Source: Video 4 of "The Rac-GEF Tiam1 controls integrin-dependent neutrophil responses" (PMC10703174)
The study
The authors compare neutrophils isolated from the bone marrow of wild type mice and of mice lacking Tiam1 or other activators of the small GTPase Rac, testing adhesion, migration, Rac activity and killing of bacteria.

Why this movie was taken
It is the wild type reference for a set of movies of neutrophils on glass. The cell comes from a Rac-FRET mouse, which expresses the Raichu-Rac reporter of Rac activity. Live ratiometric TIRF-FRET microscopy shows only the basal cell surface, next to the glass; parts of the cell away from the glass are not seen. Colour is the YFP/CFP (FRET) ratio: white/red is high Rac activity, blue is low, black is background. Single panel. Imaging starts at the first contact with the slide and lasts 10 min, one frame every 5 s. No clock or scale bar is visible in the first and last frames, and no stimulus is stated for this movie. The file was matched by its number and single panel; the frames carry no genotype label.

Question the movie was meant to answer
How are the basal footprint of the cell and the level and location of Rac activity in it arranged, and do they change over time on glass?

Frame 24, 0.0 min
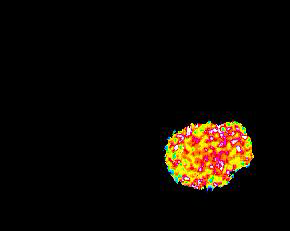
A neutrophil is spreading on glass after a slow start, and TIRF shows only the part pressed against the surface. In neutrophils generally, integrins and other receptors that engage a substrate signal to Rac activators (GEFs such as Tiam1, Vav, Prex and DOCK proteins), which load Rac with GTP. Active Rac then drives Arp2/3-dependent actin branching through the WAVE complex, pushing out lamellipodia, while GAPs switch it off again. Raichu-Rac reads this balance: when its Rac binds GTP, it folds onto a PAK domain and the FRET ratio rises. This wild type cell sets the reference for cells lacking an activator.

This frame comes almost 2 min after the cell first touched the glass, counting one frame per 5 s; times here count from it, and labelled intervals are about a quarter longer than real ones. The cell first held on by a tiny patch that grew slowly for over a minute, with Rac activity at the top of the scale across most of it. The contact then grew about sevenfold in 45 s, mostly away from that patch, as Rac activity declined. High Rac thus came before fast spreading, which fits adhesion-triggered GEF activation, although weak signal in so small a contact and a saturated scale make its level uncertain.

The cell now makes a broad, rounded contact with a smaller lobe beside the site of first contact. Rac activity is still high across nearly all of it, with many small peaks and scattered low patches at the rim. No single front or rear stands out.

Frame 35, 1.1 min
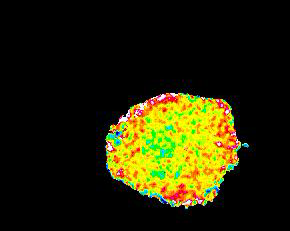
The neutrophil spreads rapidly, then begins to shift sideways. Its footprint roughly doubles within about 25 s, extending on most sides but least beyond the original smaller lobe, as expected if Rac-driven actin protrusion pushes membrane onto the glass. Growth then slows and becomes asymmetric: the flank opposite that lobe keeps advancing, while the lobe side draws back slightly, leaving a small projection that is almost separate from the footprint by 1.1 min, probably a retraction fibre or membrane remnant.

As the cell spreads, basal Rac activity falls in the centre first and becomes moderate over most of the footprint, while peaks persist in stretches of the periphery. Probably GEF activation becomes concentrated near the edge while GAPs turn Rac off beneath the cell body. High activity borders both the advancing flank and the receding side, so Rac does not yet mark a single front. The most extreme rim values could partly reflect imperfect overlay of the YFP and CFP images or weak signal. Edge movement between exposures is less likely if this movie was made as in the group's companion study, where two cameras took both channels simultaneously (PMC10293741). The high zones also extend inward.

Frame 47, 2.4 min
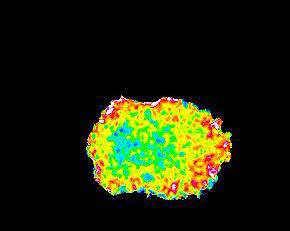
The neutrophil now moves more than it spreads: the flank opposite the original lobe advances steadily, then almost stalls after about 2 min, while the lobe side retracts more slowly. The footprint lengthens along this axis and narrows across it, so its area stays roughly constant. The small projection is left behind: its contact is lost at about 1.6 min, but a speck returns on and off at the same spot from 1.9 min, as the margin draws away. This supports a retraction remnant that still clings to the glass, at the limit of detection.

Rac activity keeps falling beneath the cell body, where the low zone deepens, widens and shifts toward the advancing flank. A thin active band remains along that flank, but the trailing side keeps a broader active region even as its edge becomes lobed. High Rac therefore does not predict net advance here. In migrating mouse neutrophils, peak Rac activity is known to alternate between leading edge and uropod (PMC10293741), so activity at the rear is not unusual. Local protrusion attempts or adhesion signalling could sustain it, while contractility pulls the margin in. Because the rim along one long side reads high and that along the other low, channel misalignment may exaggerate rim values; the interior gradient is more reliable.

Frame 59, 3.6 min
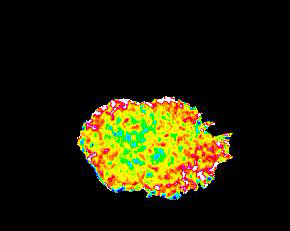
The neutrophil resumes its advance and becomes more polarised in shape. The leading flank stays almost stalled until about 2.8 min, then moves outward, narrowing toward a blunt point as the margin on one side of it draws in. Before and during this push, the active Rac band thickens along the opposite shoulder of the front, consistent with renewed actin branching there. By 3.6 min, however, the foremost point has only moderate to low activity, so protrusion and peak Rac do not coincide exactly.

At the rear, the tip barely moves while the membrane beside it retracts, leaving a narrowing tail with spikes. This tail lies next to the site where the cell first touched the glass, so its hold may date from landing. Adhesions probably hold the tip and the retraction fibres while myosin pulls in the weaker margin. Rac stays high in the tail and becomes more extensive around its base.

The low zone beneath the cell body persists until about 3.2 min, then shrinks and breaks up, so central Rac inactivation is reversible. Renewed GEF activation or reduced GAP activity could explain this rise.

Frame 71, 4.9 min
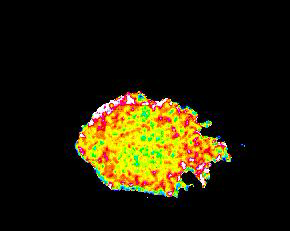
The neutrophil's protrusion shifts from its tip to one shoulder while its rear stays stuck. The tip advances slightly until about 4.3 min, then stalls. Rac activity peaks at the tip around 3.9 to 4.1 min and falls there, while a thick active band builds along the shoulder, which bulges outward by 4.9 min. This fits Rac activation moving between competing protrusion sites, with renewed Arp2/3 branching probably driving the bulge. Channel misalignment could brighten this rim, but hardly explains the band's growth and depth.

At the rear, a small gap appears just inside the margin beside the tail at about 4.1 min, then widens and opens outward. Only the contact is lost: the membrane has probably lifted or been pulled in by myosin between points that still adhere. The tail barely moves, and Rac stays high around its base and the gap, although a band of peaks there at 4.3 to 4.5 min later disperses.

Beneath the cell body the low patches keep shrinking, so the central recovery of Rac activity continues.

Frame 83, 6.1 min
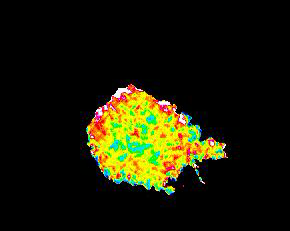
The neutrophil turns its protrusion toward the shoulder and gives up its former leading tip. The active Rac band there precedes a distinct lobe that pushes out until about 5.3 min, supporting a role for Rac-driven actin branching. Rac then stays high along the lobe's rim although its advance has stopped, so active Rac alone does not sustain net protrusion. Meanwhile the old tip withdraws and rounds off until about 5.7 min, and the footprint becomes smaller and more compact.

At the rear, the gap becomes an open notch and the membrane beside it thins to a retraction fibre whose far end stays in place. The fibre's contact is interrupted from about 5.4 min and only nearly continuous again at 6.1 min, so its middle probably lifts and touches down while the end holds. The tail narrows but hardly shortens, which suggests that adhesions still resist myosin-driven retraction. Rac activity around its base becomes patchier and lower overall.

Low Rac patches reappear beneath the cell body from about 5.3 min and enlarge, so the earlier central recovery was temporary. GAP activity or weaker GEF input could again be limiting Rac there.

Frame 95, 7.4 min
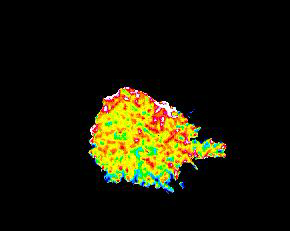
The neutrophil has largely stalled: its footprint barely moves while active Rac is redistributed around the edge. On the leading shoulder, a small active knob pushes out between about 6.3 and 7.0 min, by less than a tenth of the footprint's width, while the margin beside it draws in and the edge becomes notched. The active band there is thickest at about 6.8 min, then thins, and the knob partly draws back. This is a local protrusion attempt that does not carry the cell forward. Meanwhile Rac rises in an arc around the tail base from about 6.4 min, and activity later concentrates on the flank between the shoulder and the tail, where a bright patch reaches inward by 7.4 min and the slightly hollow edge fills out. This could be a new protrusion site competing with the shoulder, though channel misalignment may inflate this rim.

The tail tip still holds. The retraction fibre beside it again loses contact along its middle by 6.4 min, leaving a remnant that vanishes by about 6.8 min, so it probably broke or lifted under tension. Spiky, low-Rac membrane along the opposite flank suggests local retraction between persistent contacts, although misalignment may deepen its low rim.

Low patches beneath the cell body break up again, so central Rac activity keeps fluctuating.

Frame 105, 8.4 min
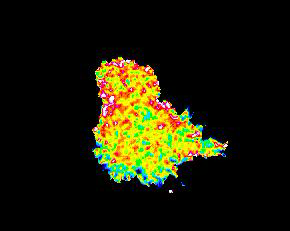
The neutrophil breaks its stall with a rapid protrusion from the crest of the leading shoulder. Until 7.9 min its footprint hardly moves but shrinks slightly, to its smallest size since spreading, while Rac activity strengthens on the shoulder's outer side. Most neutrophils also contract while stalling during chemokinesis on ICAM1 (PMC10293741). Two specks of contact then appear ahead of the margin, one frame later a small active contact has landed there, and by 8.1 min a narrow, very active projection is in place. It widens into a broad lobe by 8.4 min, enlarging the footprint. The specks suggest that membrane extended above the glass and touched down, so actual protrusion may have begun earlier than TIRF shows.

Rac peaks in the young projection, then falls to patchy, moderate levels as the lobe broadens, echoing initial spreading: probably a burst of GEF activation and actin branching, followed by GAP activity. With the lobe active and the opposite flank low, the interior shows a marked front-rear Rac difference at 8.1 to 8.3 min. The active patch nearer the tail, suggested earlier as a new protrusion site, produces no lasting advance and shrinks.

The tail tip still holds. On the flank opposite the lobe, a spike leaves its end behind as a detached remnant, and the low-Rac margin becomes more notched, consistent with retraction between adhesions.

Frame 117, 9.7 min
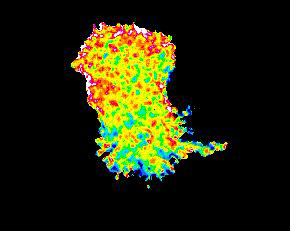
The neutrophil turns its new lobe into a broad front and repolarises roughly at right angles to its old tail axis. The lobe advances fastest until about 8.9 min, more slowly to 9.5 min, then nearly stops while spreading sideways. The opposite flank retracts far less, so the footprint elongates and enlarges: protrusion is outpacing rear release.

Active Rac persists in patches along the advancing margin and one side of the lobe, consistent with sustained local GEF input and actin branching. The opposite flank, now the functional rear, shows a rise around 8.8 to 8.9 min that almost levels the earlier front-rear difference, then low-Rac zones spread inward from about 9.3 min. The difference thus returns along the cell's new long axis; misalignment exaggerates its rims, but the interior supports it. The tail also changes state: its Rac activity, moderate until 8.4 min, falls to low by 9.4 min, then begins to recover.

The rear margin frays into spikes and clefts, and a gap opens near the tail base by 9.5 min. The tail thins while its tip holds, so its grip does not depend on high local Rac. The neighbouring membrane draws in, leaving fibres. Myosin probably pulls against lasting adhesions, while reduced Rac limits renewed spreading there.

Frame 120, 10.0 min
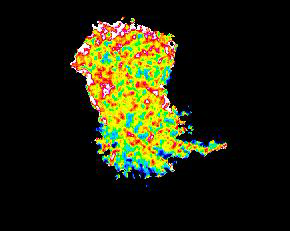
The neutrophil keeps its new front-rear axis while both ends move only slightly. At the front, Rac activity rises along the margin and at the side point, with the band reaching inward more than misalignment alone would explain, yet the edge barely advances. Tiny contacts appear at and just ahead of it by 10.0 min, somewhat as before the earlier burst, so membrane may again be touching down, but the movie ends before this can be tested.

At the rear, the rim closing the gap near the tail base breaks by 9.9 min, turning it into an open notch, as the earlier gap did. Beside it, the low-Rac margin frays into a comb of thin contacts, consistent with myosin tension peeling membrane from persistent adhesions. The tail tip still holds, and Rac activity in the tail recovers further from its recent low, so not all of the rear is inactive.

From first contact to the end, this wild type cell thus passes from high Rac activity across the whole contact to shifting, edge-biased activity, with a front-rear difference that comes and goes before settling on the final long axis. High Rac often accompanies protrusion but does not guarantee it.

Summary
Adhesion to glass activates Rac through GEFs, and active Rac promotes Arp2/3-driven protrusion; GAPs switch it off, while myosin probably pulls in weakly adherent margins. That scheme comes from other work; this movie shows the Rac readout and basal contact.

Before 0.0 min the neutrophil holds a tiny contact with very high Rac activity for over a minute, then spreads fast. At 0.0 min, nearly 2 min after first contact at 5 s per frame, Rac is still high almost throughout. The footprint doubles within 25 s, while Rac activity falls beneath the cell body and persists at parts of the edge. By 2.4 min the cell has shifted and elongated, with active Rac at both ends. From 3.6 min it keeps an anchored tail near its landing site, and by 5.3 min protrusion has moved from the old tip to a shoulder. After a stall from about 6 to 7.9 min, with a slight net contraction, a very active projection touches down at about 8.1 min and widens into a lobe. By 10.0 min this lobe is a broad, Rac-rich front, opposite a frayed rear with low Rac, nearly at right angles to the tail.

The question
The movie answers this partly. The basal footprint changes from a tiny patch to a compact, rounded contact (0.0 min), a spread oval (2.4 min), a body with an anchored tail (6.1 min), and a long contact with a broad front (8.4 and 10.0 min). Overall Rac activity falls until about 2.3 min, partly recovers by 4.6 min, then stays nearly level from 6 to 10 min, through stall and burst, so later changes are mainly in location. Low central patches come and go. The active shoulder side reads higher than the opposite flank from about 5.3 min; this difference is marked at 8.1 to 8.3 min, almost fades by 8.8 min, and returns from 9.3 min along the new long axis. The pattern is clear, but absolute levels are not: rim values may be distorted by channel misalignment, no scale is given, and this is one cell. In the companion movie, a Dock2-deficient cell also spreads but reads low after the start and forms no tail or broad front, so the wild type pattern is not an automatic result of spreading; the role of Tiam1 cannot be judged from this movie.

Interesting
First, high Rac activity and edge advance often separate: the shoulder stays active while stalled at 6.1 min, and the rear is active at 2.4 min while withdrawing. Rac may be necessary but insufficient, with actin supply, membrane tension or adhesion limiting advance. In migrating neutrophils, peak Rac also alternates between front and uropod in waves of about 8 s (PMC10293741), too fast to resolve well at 5 s per frame. I am moderately sure, given the rim artefact; faster imaging of Rac with WAVE or Arp2/3, after channel registration, would test it.

Second, tiny specks of contact precede the rapid projection at 8.1 min, and similar ones appear at 10.0 min. Membrane may extend above the glass and then land, so TIRF would date protrusion too late. The first specks are minute, but the projection lands where they appeared; combined TIRF and lattice light-sheet imaging would show the origin.

Third, the tail tip holds from about 3.6 to 10.0 min, next to the site of first contact, while the cell repolarises and tail Rac falls and partly recovers. This suggests an unusually durable adhesion, perhaps formed at landing, that does not need high local Rac. Its persistence is clear, its molecular basis unknown; imaging integrins and talin, blocking β2 integrins or inhibiting myosin would test it.

